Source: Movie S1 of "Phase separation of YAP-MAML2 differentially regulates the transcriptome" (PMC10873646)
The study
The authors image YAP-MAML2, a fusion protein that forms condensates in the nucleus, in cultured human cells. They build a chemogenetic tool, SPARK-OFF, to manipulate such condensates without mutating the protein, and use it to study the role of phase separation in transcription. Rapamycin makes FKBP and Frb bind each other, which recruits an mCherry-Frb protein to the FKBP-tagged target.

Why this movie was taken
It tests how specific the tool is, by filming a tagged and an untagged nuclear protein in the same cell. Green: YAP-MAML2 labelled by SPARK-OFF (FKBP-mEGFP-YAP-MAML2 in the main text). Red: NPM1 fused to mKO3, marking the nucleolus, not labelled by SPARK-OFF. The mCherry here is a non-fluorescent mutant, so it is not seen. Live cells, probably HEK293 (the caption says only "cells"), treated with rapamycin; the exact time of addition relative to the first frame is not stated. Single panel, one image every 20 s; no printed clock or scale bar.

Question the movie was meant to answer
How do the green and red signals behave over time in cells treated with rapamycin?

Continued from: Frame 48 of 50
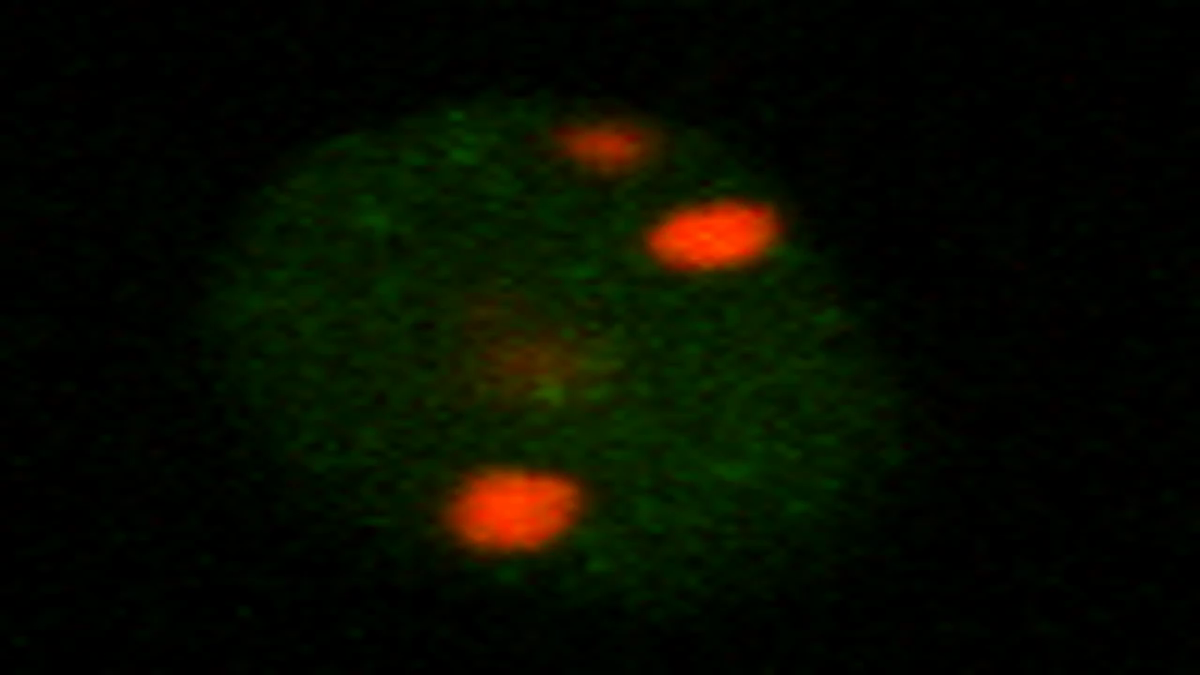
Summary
YAP-MAML2 and NPM1 form separate condensates in one nucleus. YAP-MAML2 probably gathers through weak multivalent contacts. NPM1 concentrates in nucleoli, where it is known to bind rRNA and arginine-rich proteins. Rapamycin should bridge FKBP on YAP-MAML2 to unseen mCherry-Frb, which probably makes the fusion more soluble.

The 50 frames repeat 20 distinct images, so at one image every 20 s the movie spans 6 min 20 s. For about 3 min, YAP-MAML2 stayed in a few dozen puncta, with local dimming and sharpening mostly explained by focus. From about 3 min 20 s the puncta dimmed together, and by 4 min a typical one had lost about 70% of its contrast while the dilute nuclear pool rose by about a quarter. Most remaining puncta faded by 4 min 20 s, and only weak specks were left at 5 min. The droplets dimmed in place, without obvious fusion, and the fusion protein stayed nuclear. It remained dispersed to the last image, consistent with a durable rapamycin bridge. NPM1 stayed concentrated in compact nucleoli throughout.

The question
YAP-MAML2 changes from discrete puncta to a nearly even nuclear pool, while NPM1 stays in its nucleoli. The movie answers this clearly for this nucleus. Frames 1–23 show both condensates, frames 25–30 show the transition, and frames 38–48 show dispersed YAP-MAML2 beside intact nucleoli. The raised pool and the nearly constant total signal outside nucleoli argue against bleaching or degradation, and the sharp nucleoli argue against focus loss.

It supports specificity only partly. One nucleus and one untagged protein are shown, NPM1 is followed for only about 2 min after most YAP-MAML2 disperses, nucleoli may simply be more robust, and their display is partly saturated, which could hide a small loss. Neither mCherry-Frb loading nor a no-rapamycin control is visible. The unstated addition time prevents measuring the drug's delay.

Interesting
1. YAP-MAML2 persists for about 3 min, then loses most of its puncta within about 1 min, bright and dim ones by similar fractions. This could reflect a solubility threshold crossed nucleus-wide, or simply late rapamycin arrival; in other HEK293 work, rapamycin gathered an FKBP-tagged protein into Frb droplets about 2 min after addition (PMC10375881). Confidence is high in the order of events, good in the times if each new image is 20 s, low in the cause. Imaging fluorescent mCherry-Frb with timed rapamycin doses would relate loading to dissolution.

2. YAP-MAML2 puncta largely keep their places, several beside nucleoli, and fade there. Two neighbours that briefly looked joined were later resolved as separate. Chromatin confinement or TEAD tethering could hold them. Confidence is good for limited mobility, low for tethering. Tracking puncta alongside labelled TEAD target loci, with a TEAD-binding mutant, would test this.

3. The two bright nucleoli lie about 11% farther apart in frames 38–48 than in frames 1–23, where their spacing was fairly steady. The rise begins between 3 min 20 s and 3 min 40 s, while YAP-MAML2 dissolves, and then fluctuates, although the projected nuclear area grows by only about 2%. Tilting or reshaping of the nucleus is likelier than swelling; any link to dissolution is a guess. Confidence is moderate for the projected spacing, low for its meaning. Three-dimensional imaging with a chromatin marker, comparing rapamycin-treated cells with and without the FKBP tag, would separate these.

